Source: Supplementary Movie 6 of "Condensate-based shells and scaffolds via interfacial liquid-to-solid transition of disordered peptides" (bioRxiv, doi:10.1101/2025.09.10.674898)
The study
The authors work with CT45, a synthetic, disordered 45-amino-acid peptide from the C-terminus of a glycine-rich tick salivary protein. They test how it behaves at boundaries between more polar and less polar liquids. The system is cell-free.

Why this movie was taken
It tests a short-lived boundary between two miscible solvents, water and acetone, on an open glass slide where acetone evaporates quickly. In the matching figure, 4 µL of aqueous solution (55 µM CT45, unlabelled to TAMRA-labelled 10:1, with 300 mM Na2HPO4) was added to 36 µL acetone on a clean cover glass; the movie presumably uses the same recipe. Left panel: bright-field, in which the round objects at the start are water-in-acetone droplets. Right panel: fluorescence of TAMRA-CT45 (red, labelled TAMRA-CT), showing where the peptide is. The printed clock runs from 0 to 20 min. Scale bar 100 µm.

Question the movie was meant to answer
Where is the peptide relative to the droplets after mixing, and what happens to the droplets and the labelled peptide over time in this open setting?

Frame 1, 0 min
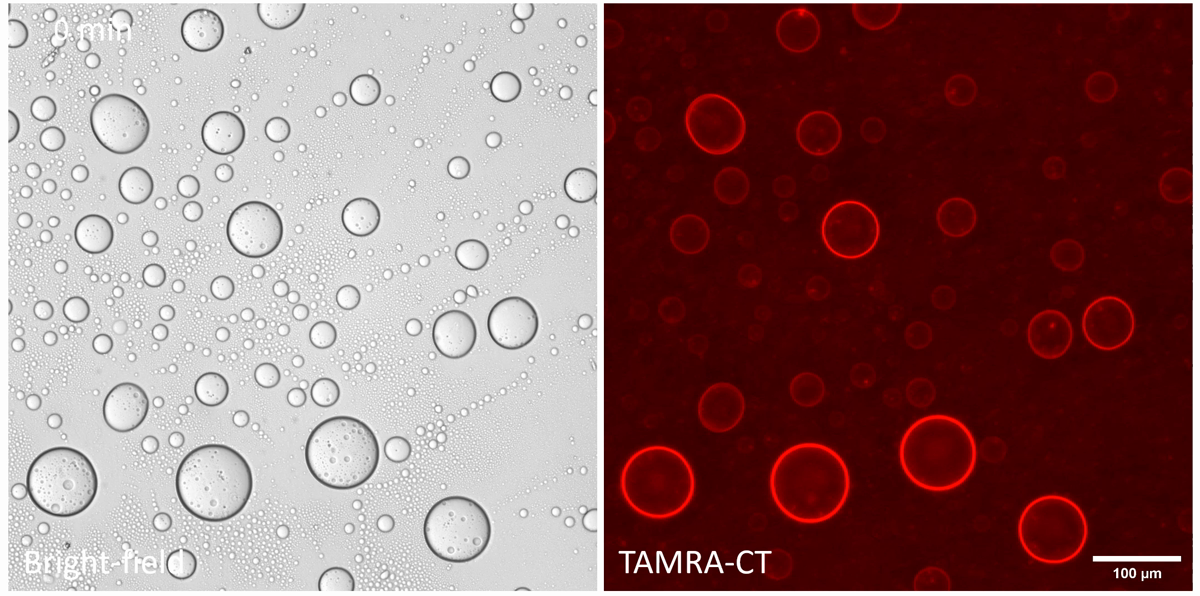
CT45 is a short, disordered peptide from a tick salivary protein, filmed here without cells as it meets a boundary between two solvents. Water and acetone normally mix completely, but phosphate is poorly soluble in acetone and probably salts the mixture apart, so that salty, water-rich droplets persist for a while in the acetone-rich surroundings. A flexible chain with both polar and less polar residues can lower its energy by sitting where the two liquids meet. The experiment asks whether CT45 does so at such a temporary boundary, and what becomes of it as acetone evaporates from the open slide.

At 0 min the peptide is already concentrated at the droplet boundary: TAMRA-CT45 outlines the droplets as thin, smooth, continuous rims, while their interiors are only slightly brighter than the liquid outside. Adsorption therefore outpaced the start of recording. The largest droplets, about 85 µm across, carry the brightest rims, and small ones are barely outlined. A larger droplet holds more peptide per unit of surface, which could explain this, although a deeper shell seen edge-on also looks brighter. Many large droplets contain smaller inclusions, perhaps trapped acetone-rich liquid, and a few faint peptide spots. The frame cannot tell whether the rim is a fluid layer or a solid skin.

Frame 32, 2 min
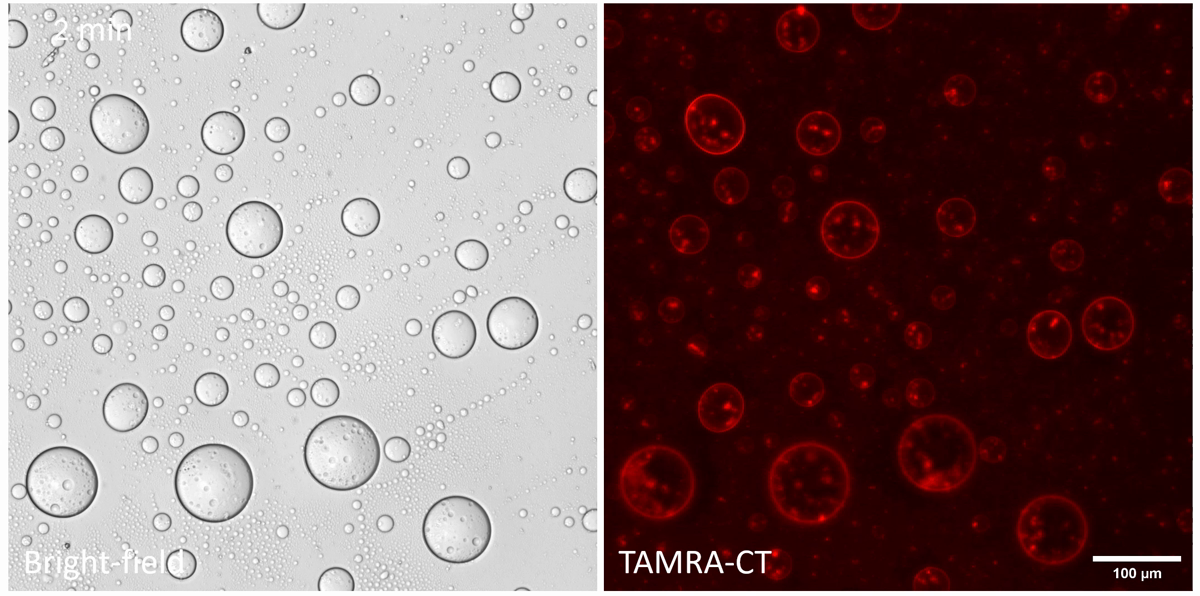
CT45 is now gathering into dense clusters while its coat thins on the largest droplets. Within two minutes, rim signal above the surroundings falls by more than half on the four largest droplets but hardly changes on mid-sized ones about 40 µm across, so a uniform change of brightness cannot explain the loss. Bright TAMRA-CT45 spots and patches have appeared across droplets of nearly every size, some clumped against the rim. The faint spots already present at 0 min seem to have acted as seeds, since at least two have become brighter clusters in the same droplets.

The peptide is probably condensing as acetone evaporates and the liquid composition shifts, favouring peptide-peptide contacts. Phosphate may help by salting it out, as it does for the parent protein (PMC11794139). Diffuse signal has also fallen inside and outside the droplets, consistent with dissolved peptide being collected, although changed focus or display scaling could contribute.

The larger droplets stay in place and widen by only 1 to 3%, while the smallest ones become fewer, by roughly a quarter. They probably dissolve or feed larger neighbours, so the boundary itself is already changing before any large droplet collapses. The clusters could be inside the droplets or on their upper or lower surfaces, and could be liquid or solid.

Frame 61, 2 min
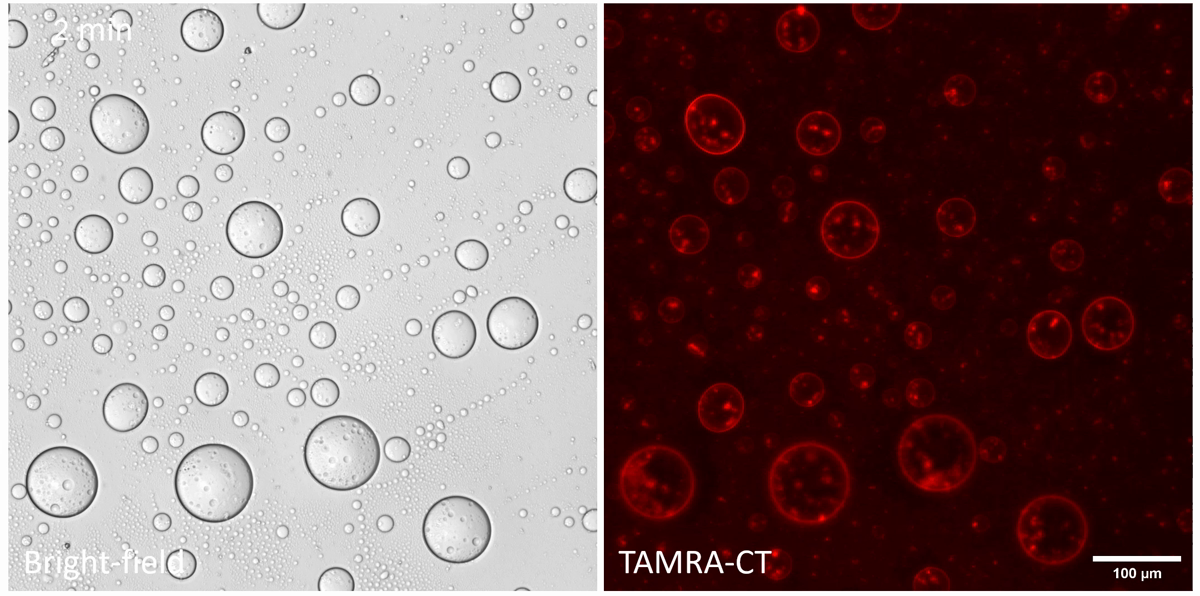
The peptide and droplets show no resolvable change here: the clock still reads 2 min, and every rim and cluster keeps its place. This is probably the same recorded time point held on screen, so the stillness does not show that the clusters are solid or that rearrangement has stopped.

CT45 occupies two pools at this stage, a continuous coat on the larger droplets and dense clusters within their outlines. Mid-sized droplets still carry sharp TAMRA-CT45 rims, and the softer rims of the largest droplets could partly reflect their widest level lying out of focus. Some clusters are elongated rather than round, including one in a mid-sized droplet. Such shapes could mean material too stiff to round up quickly, or several small clusters lying side by side.

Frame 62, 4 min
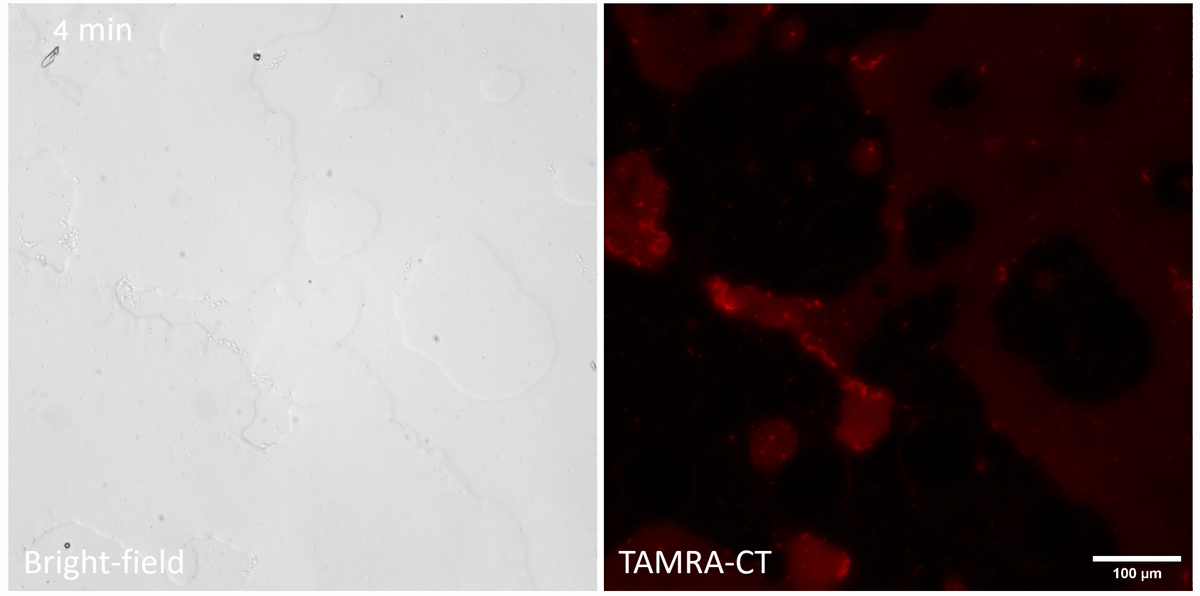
The droplet boundary that held CT45 has collapsed: no round droplet with a sharp peptide rim remains, and the liquid now lies in broad, irregular pools with faint bright-field edges. Most of the acetone has probably evaporated, letting the salty water merge and spread over the glass, although the collapse itself fell between the frames.

Without that boundary, TAMRA-CT45 fills the pools diffusely, brighter in the small ones and dimmer in the large one, which may be thinner or more dilute. Part of the coat and clusters has therefore probably dispersed back into the water. Another part persists as grains and crooked strands that line some pool edges, perhaps swept there by the moving liquid.

Faint peptide arcs in the dark areas coincide with the former rims of several droplets, so some of the coat stuck to the glass and did not flow away. The dark areas are probably drained glass, but a peptide-poor film would look similar.

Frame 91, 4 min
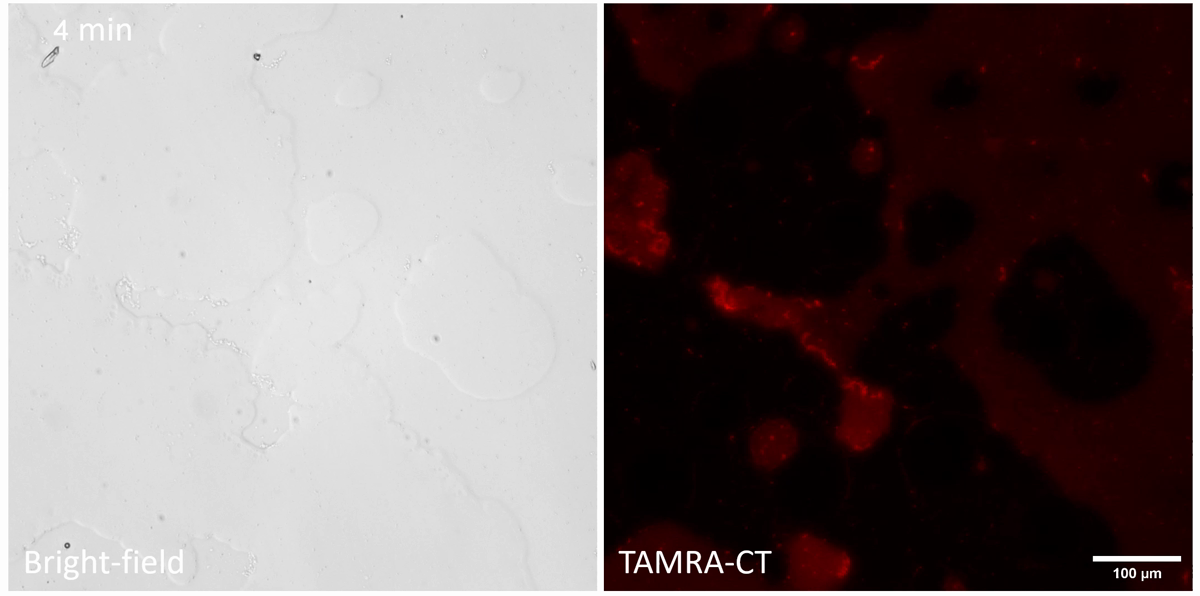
CT45 and the liquid around it show no change here: the clock still reads 4 min, and every pool edge, grain and strand keeps its place. This is probably the same recorded time point held on screen, so it says nothing about whether the peptide has set or the liquid has stopped moving.

The peptide-poor areas need a more cautious reading than "probably drained glass". Those enclosed by the large TAMRA-CT45-filled pool match smooth, rounded, very faint bright-field outlines. They could be holes where a thin water film has pulled back from the glass, but leftover acetone-rich liquid that excludes the peptide would also look like this. If liquid remains there, some solvent boundary still exists, yet CT45 no longer coats it continuously; only scattered grains mark its edge.

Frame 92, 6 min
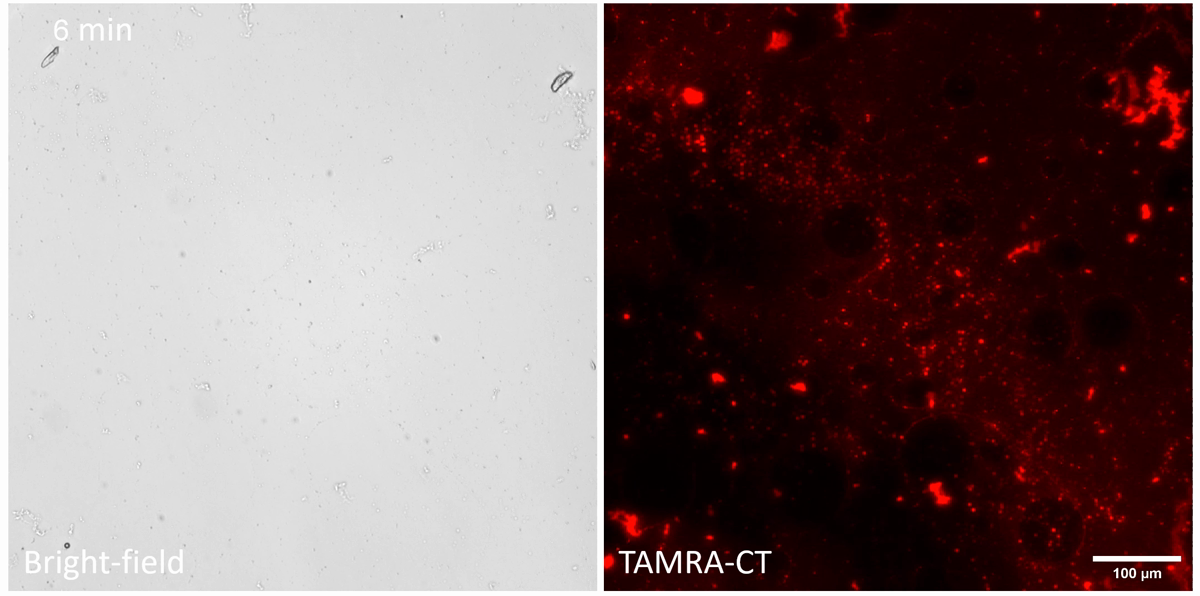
CT45 is now present as roughly a thousand separate particles and a smaller set of large aggregates. The pools of diffuse TAMRA-CT45 and their bright-field edges have gone. In their place, mostly round, micrometre-scale spots lie over a faint haze, and well over a third of them sit in areas that were peptide-poor at 4 min. The liquid has probably become one continuous, salty water film as the last acetone escaped. Further evaporation could concentrate peptide and phosphate enough to drive phase separation, probably into peptide-rich droplets, though spots this small could also be solid grains. The change fell between frames, however, and the field's total signal nearly doubled, so moving liquid may also have carried particles and coat fragments in from elsewhere; different display scaling could contribute.

Brighter, irregular lumps form a second population, including a branched mass about 100 µm across that is also visible in bright-field. They have not rounded up, so they are probably stiffer. The strands at the old pool edges are no longer there, so flow probably moved or broke them up.

Peptide-poor discs lie where nearly all the larger 0 min droplets sat (18 of 19 measured), two of them within the former large gap. This match makes them probable footprints of the original droplets, though small remnants of liquid that excludes peptide could look similar.

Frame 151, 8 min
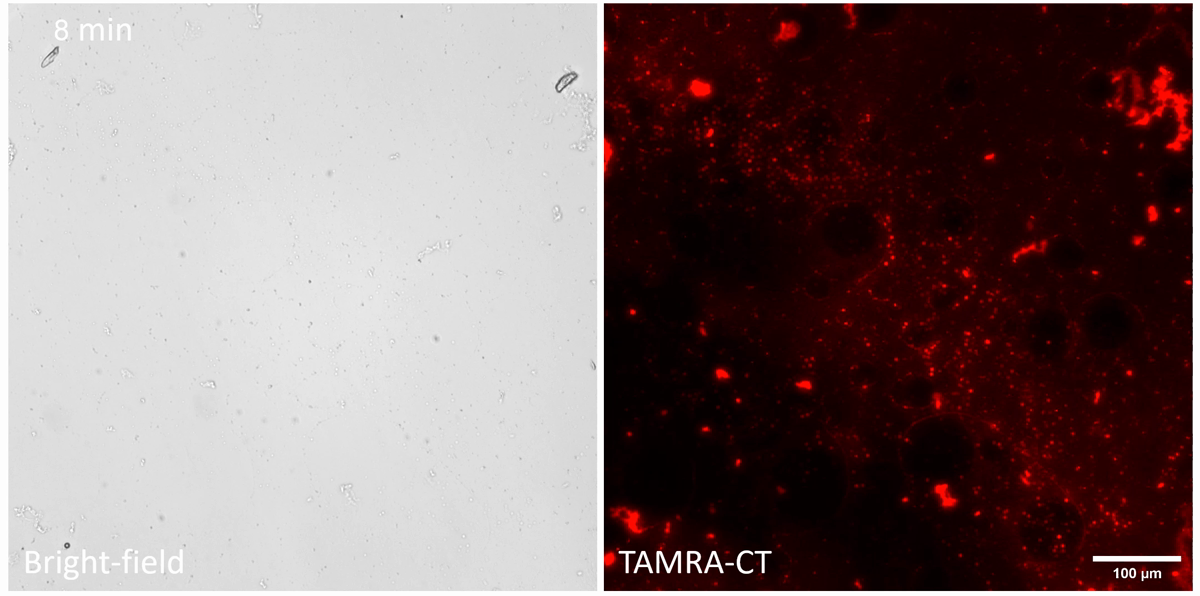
CT45 has passed from wholesale rearrangement to slow transport: its particles persist in nearly unchanged number, about a thousand, and the liquid carries them. Most large TAMRA-CT45 lumps have moved about 4 to 14 µm toward broadly the same side, and another has entered at the edge. The branched mass moves with little change of outline, supporting a stiff aggregate.

Some gathering occurs locally. Near a large lump, a tight clump of a few touching spots has become one bright, elongated body, with small spots still scattered around it. Beside one peptide-poor disc, a double row has become a sparser, roughly single line. Collision and sticking probably explain this, since the elongated product has not rounded up, although slow droplet fusion or some spots drifting out of focus would look similar. No field-wide coarsening is evident.

The peptide-poor discs stay put while the lumps shift past them, which favours footprints left on the glass by earlier droplets, though pinned liquid remnants remain possible. The diffuse haze has barely changed, so some peptide probably remains dissolved or adsorbed.

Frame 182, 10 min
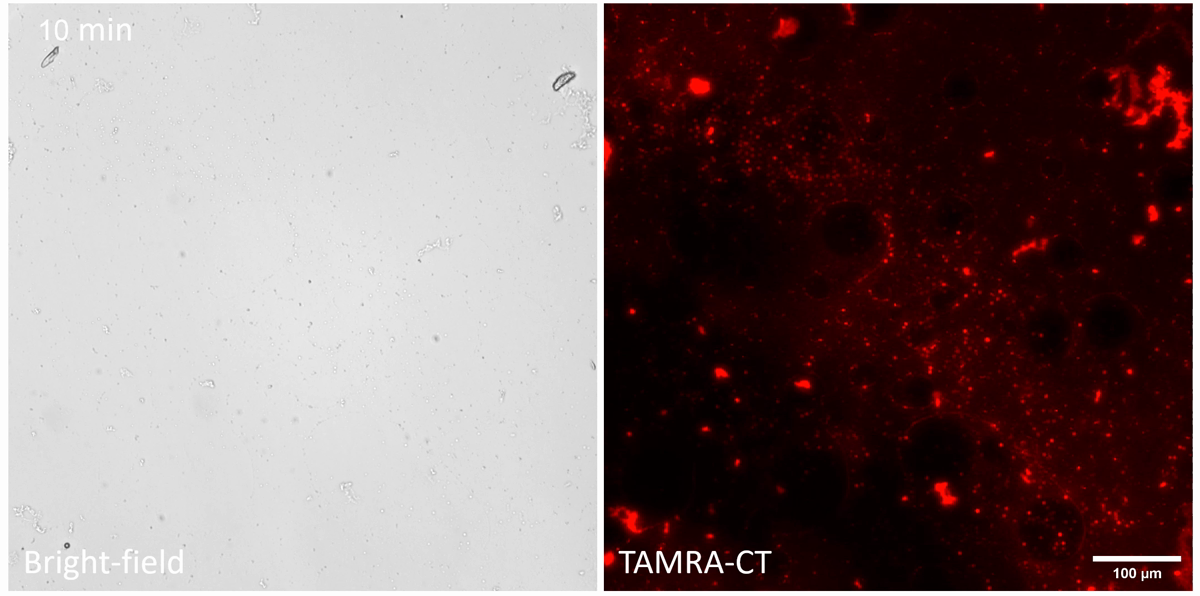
CT45 has almost stopped rearranging. Over two minutes the irregular TAMRA-CT45 lumps, the branched mass and the crooked strand keep their outlines, and most lumps shift by only about 2 µm, less than in the previous interval. Small particles, including the row beside one peptide-poor disc, move by about as little. The remaining lump shifts share a direction, so flow has probably slackened; nothing here shows that the particles are stuck to the glass.

Exchange has not ceased entirely. A few small spots become distinct beside the discs, while some in the densely speckled areas fade, perhaps through drift, merging or slight defocus. There is no clear field-wide fall in particle number.

The lumps still do not round up, which fits stiff aggregates. The discs neither shrink nor fill, so surface footprints remain likelier than evaporating solvent. The persistent haze indicates that some peptide stays outside the particles, either dissolved or adsorbed to the glass.

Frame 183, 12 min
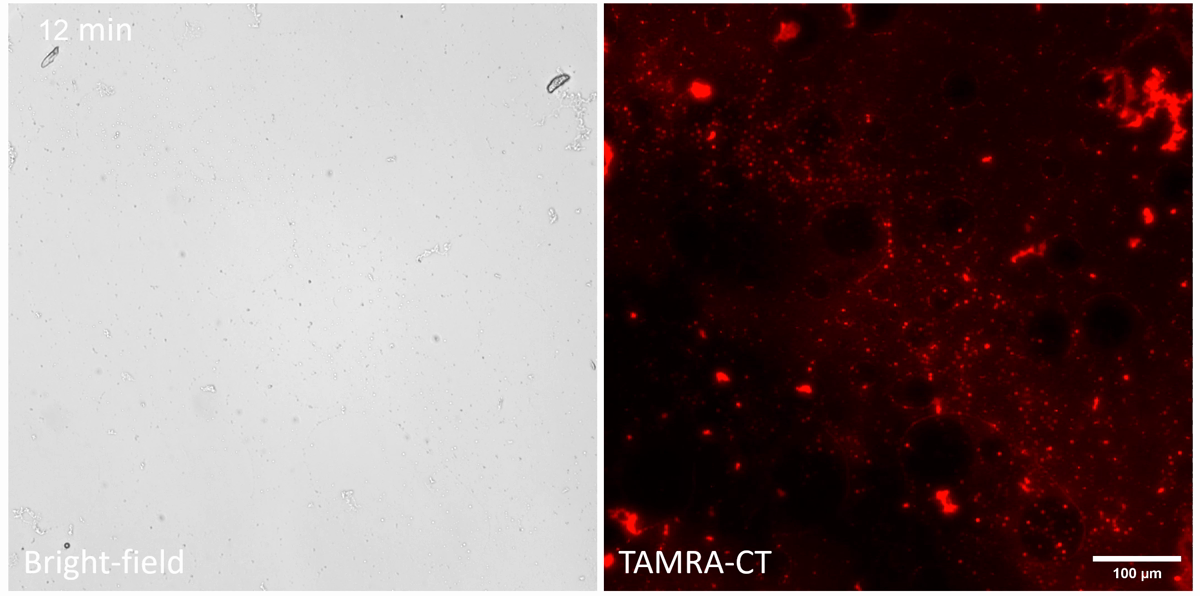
CT45 has stopped condensing visibly, but much of the condensed peptide is still afloat. The larger TAMRA-CT45 lumps, the crooked strand and many small particles drift together by roughly 2 to 10 µm, most by 4 to 8 µm, while the peptide-poor discs hold their positions. Even the row beside one disc moves. Liquid therefore remains over the glass, probably a salty water film stirred by evaporation.

The drift has turned, and no longer runs the way it did between 6 and 8 min, so the film is not simply draining one way. Its direction varies smoothly across the field, as expected for gentle flow, and the branched mass is carried with little change in outline. It behaves as a cohesive aggregate, though such slow flow hardly tests its stiffness.

A particle within one disc shifts with its neighbours, suggesting that it floats above a mark on the glass and favouring footprints over trapped solvent. By contrast, a spot at another disc's margin barely moves and may be attached. No clear fusion or rounding appears.

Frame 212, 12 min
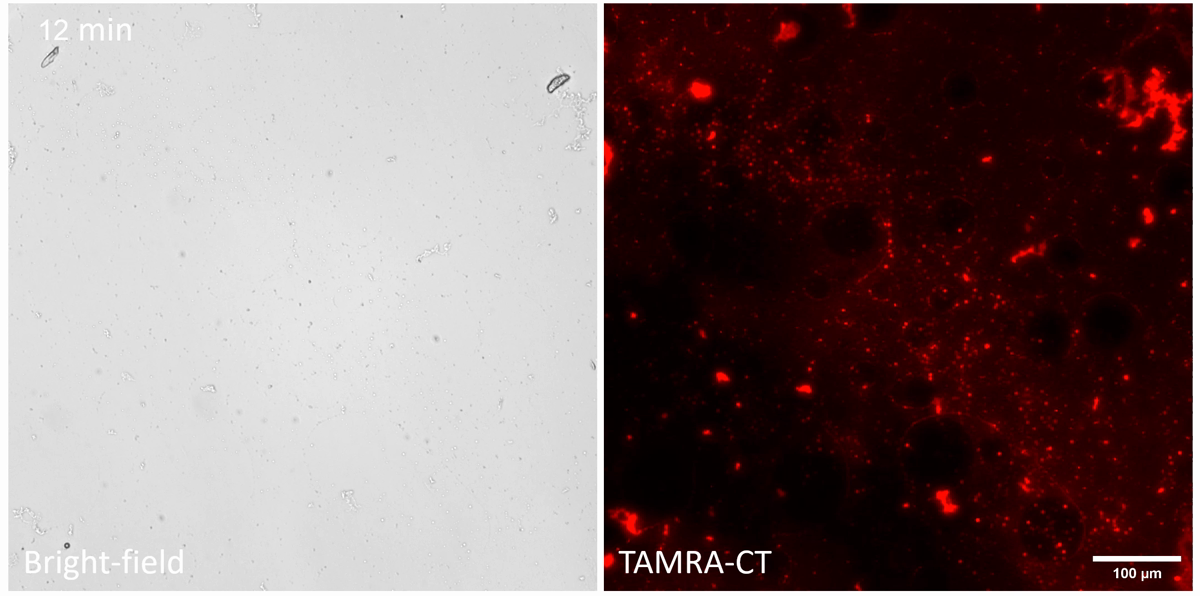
CT45 and the surrounding film show no resolvable change: the clock still reads 12 min, and every lump, particle and disc keeps its place. This is probably the same recorded time point held on screen, so it does not mean that the drift has stopped.

The peptide-poor discs do refine the reading of the haze. Their centres are almost free of TAMRA-CT45 signal, about one sixth of the surrounding level in the darkest, although at least one has a particle within its outline. If the discs are footprints on the glass, dissolved peptide in the liquid above should partly fill them with signal. Their darkness therefore suggests that much of the haze is peptide adsorbed to the glass around them. Thin, broken peptide arcs beside several discs could be remnants of the original droplet coats. Liquid pockets that exclude peptide remain possible, but the discs show no clear bright-field edge.

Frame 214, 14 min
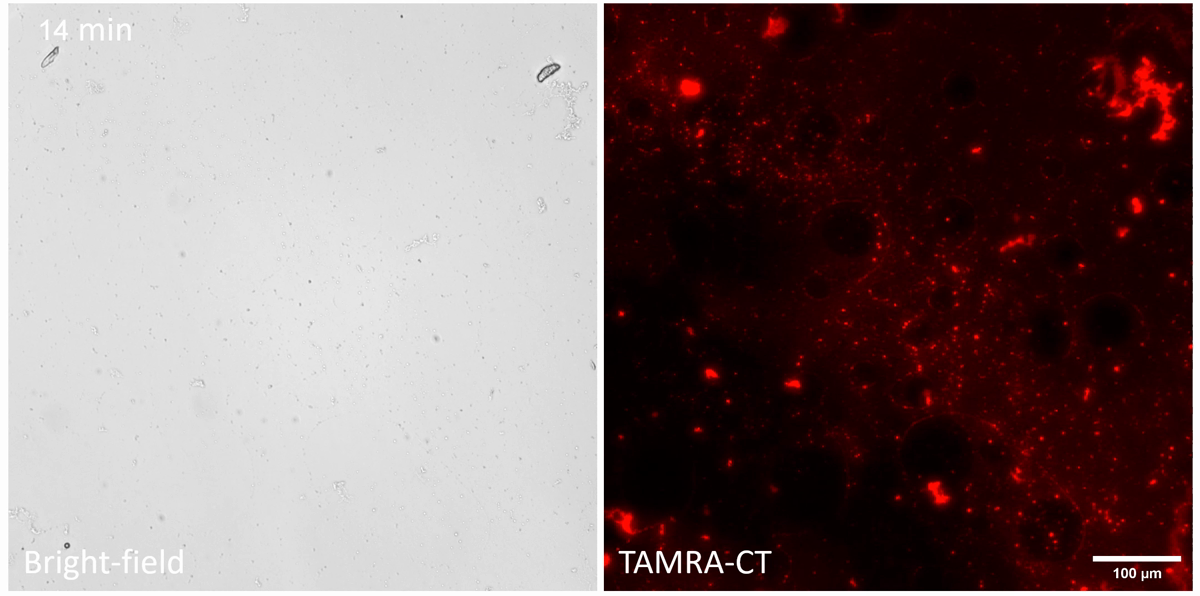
CT45 shows no clear new condensation, fusion or rounding, while the liquid film carries its aggregates faster. The branched mass, the crooked strand and most larger TAMRA-CT45 lumps drift about 10 to 18 µm together, roughly twice the previous shift and in a new direction, with little change in outline. Evaporation probably drives this flow, so the film is still wet at 14 min. One large lump near the field's lower corner moves only about 4 to 5 µm, so it either drags on the glass or lies in slower liquid.

The peptide-poor discs and the faint peptide arcs around them stay fixed. One particle has crossed from the margin of a disc into its interior, and others shift across a neighbouring disc along with the general drift. Their passage strongly supports the footprint reading: the discs mark the glass, and liquid flows over them. A pocket of immiscible liquid filling the film's depth would probably have diverted or trapped these particles, though a thinner pinned remnant cannot be excluded.

